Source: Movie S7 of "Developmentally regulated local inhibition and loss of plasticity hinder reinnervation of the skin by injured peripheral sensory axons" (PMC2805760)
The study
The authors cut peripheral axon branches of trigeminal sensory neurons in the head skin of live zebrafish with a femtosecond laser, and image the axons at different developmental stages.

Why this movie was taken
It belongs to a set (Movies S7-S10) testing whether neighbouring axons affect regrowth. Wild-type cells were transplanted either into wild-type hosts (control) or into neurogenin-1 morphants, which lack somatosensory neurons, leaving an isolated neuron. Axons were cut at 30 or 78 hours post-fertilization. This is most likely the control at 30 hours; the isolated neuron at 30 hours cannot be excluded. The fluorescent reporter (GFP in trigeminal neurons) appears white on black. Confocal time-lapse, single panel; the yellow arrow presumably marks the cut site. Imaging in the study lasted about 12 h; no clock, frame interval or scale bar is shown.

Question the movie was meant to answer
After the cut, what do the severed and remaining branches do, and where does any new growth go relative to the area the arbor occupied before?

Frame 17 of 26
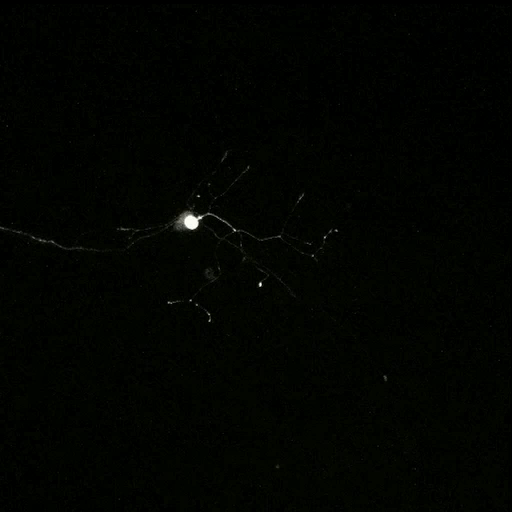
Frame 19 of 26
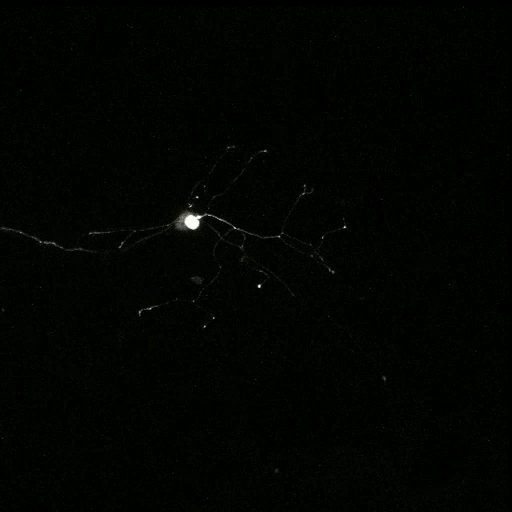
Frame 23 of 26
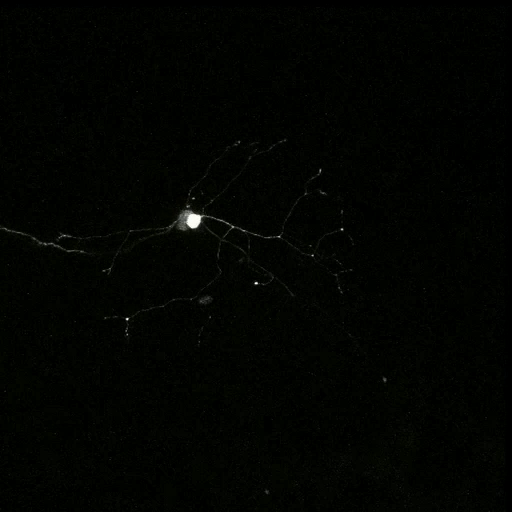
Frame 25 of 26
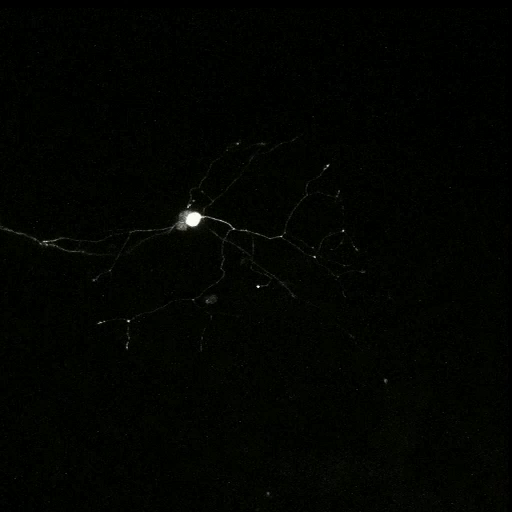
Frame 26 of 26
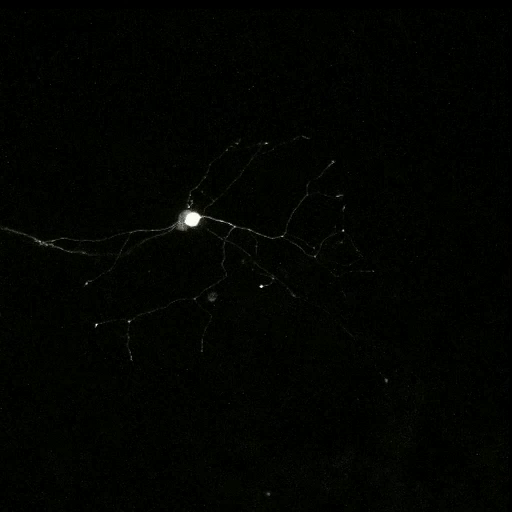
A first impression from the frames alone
Two independent processes stop climbing at nearly the same level and both run sideways, as if meeting an unseen boundary. Seen: the highest process reaches a level at frame 18, then its tip gains almost nothing for the rest of the movie and spreads into short lateral arms. The trunk branch climbs steeply until about frame 19, reaches nearly the same level, broadens, and from frames 21-26 advances mostly sideways along it. The notes follow each process but do not link the two turns. Known: trigeminal arbors on the two sides of the head repel each other, which helps define the midline, and unlabelled neighbours should be present in a wild-type host. Inference: both tips met one shared boundary, such as unlabelled arbors, a midline or an eye or tissue edge. Mutual guidance between the two processes, or a change in skin curvature, would be alternatives. If the boundary is made of axons, it would support the wild-type-host control reading and make neighbours visible through what the labelled tips do.

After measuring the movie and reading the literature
Two regrowing nerve tips level off together
In one fish, two branches of a skin-sensing neuron climb and then slow or turn at a similar height, near a faint drop in background glow that was there before they arrived, but whether tissue shape, unseen neighbouring nerves or chance is the cause was not tested.

The test that would name the cause could not be run: no movie here labels all neighbours or shows the head outline, and depth is lost. What follows concerns one cell.

After its main branch is cut, this trigeminal neuron sends processes upward. Two of three level off. The highest rises about 4 px per frame to frame 18 and then gains about 5 px in eight frames. The branch beside it bends between frames 18 and 19, pauses, then moves 43 px sideways and 13 px up by frame 26. Both changes far exceed drift. The third never reaches that height and says nothing. The first description needs trimming: the second branch keeps climbing gently, and the first sends out a long side arm that meets a later branch of the second.

Is there a border? No axon is visible. In frames 7-11, before the tips arrive, the masked background steps in 12 of 12 column bands with R2 0.56-0.81, against 2 of 42 control windows reaching that fit. The step is thus unlikely to be created by the neurites or by the fitting. But it is about one grey level, it shifts and weakens later, frame 16 lacks it, and uneven illumination may contribute. It also does not coincide well with the turns: the second branch bends 10-20 px below it, and the contaminated band at the first tip puts it at y 159, below where that tip ends.

Movie 09, the isolated neuron by its match to Fig. 3E, was my comparison. With neurites masked its background edge remains, but the arbor's outer margin lies within 10 px of it in 6 of 11 bands at one threshold and 3 of 9 at another, and bright signal lies well beyond it in 2 of 11. So an arbor margin partly near an edge, without neighbours, is suggested in one animal; following of an edge is not shown. No other opened movie repeats the paired levelling (0 of 4).

The control identity stands for a separate reason: Fig. 3D traces this cell and is labelled wild-type into wild-type, 30 hpf. That tracing omits the two upper processes, and neither the text nor Figs 1, 2 and 4 mentions them. The supplementary PDF was unavailable.

Verdict: observation partly confirmed; cause cannot be told. A tissue or surface edge is slightly favoured (40%) over hidden neighbours (30%) and self-contact or chance (25%). The levelling alone should not be read as evidence of unseen axons. The original stack with labelled neighbours would decide.

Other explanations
Unlabelled neighbouring axons, about 30%. For: the cell matches the wild-type-host control in Fig. 3D, where the paper reports competition at 30 hpf. Against: no axon is visible; nothing in this movie tests it. Movie 09 does not exclude it.
The cell's own branches, or independent pauses coinciding by chance, about 25%. For: n is two tips; B bends well below A's level; arms of A and B meet in f24-26. Against: A stalls for 8 frames and three ends lie within about 6 px of each other.
Imaging artefact in the stall or turn itself, about 5%. Against: drift is 2-3 px and debris stays put. The background step, as opposed to the turn, could still be partly illumination or compression.
Midline: not testable, since the view is not registered.

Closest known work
Nearest opened: PMC2805760 (whole text), the same cell; it reports that trigeminal axons repel one another and compete for skin at 30 hpf. Different: it does not describe these two tips, and what is left as new is only that 2 processes of one cell slow or turn at a similar level near a background step.
PMC5397401 (passages opened): says peripheral axons repel each other on contact, citing Liu and Halloran 2005 and Sagasti et al. 2005; Rohon-Beard neurons, no border.
PMC2959082 (passages opened): tiling review; only its citation of Sagasti et al. 2005 was seen.
PMC3101194 (passages opened): regeneration at 30 hpf, repellents presumed absent; no levelling tips.
PMC2726581 (passages opened): the group's protocol, maximum projections of stacks.
Sagasti et al. 2005, the likely closest work, was not found in the open collection and was not read.

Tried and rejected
Drift as cause: only 2-3 px. Sigmoid fits of the edge: unstable, replaced by masked changepoints with control windows. First masked profile of movie 09: void, mask removed everything; unmasked redo could include neurite signal, so it was repeated masked. Quoting only the four matching rows of movie 09, as I first did, was selective and is withdrawn. Movie 03: background falls from 24.6 to about 15 near y 320-400, but tips were not measured against it. Frame 16 as a check: no clear edge. Branch C as a control: never reaches the level.

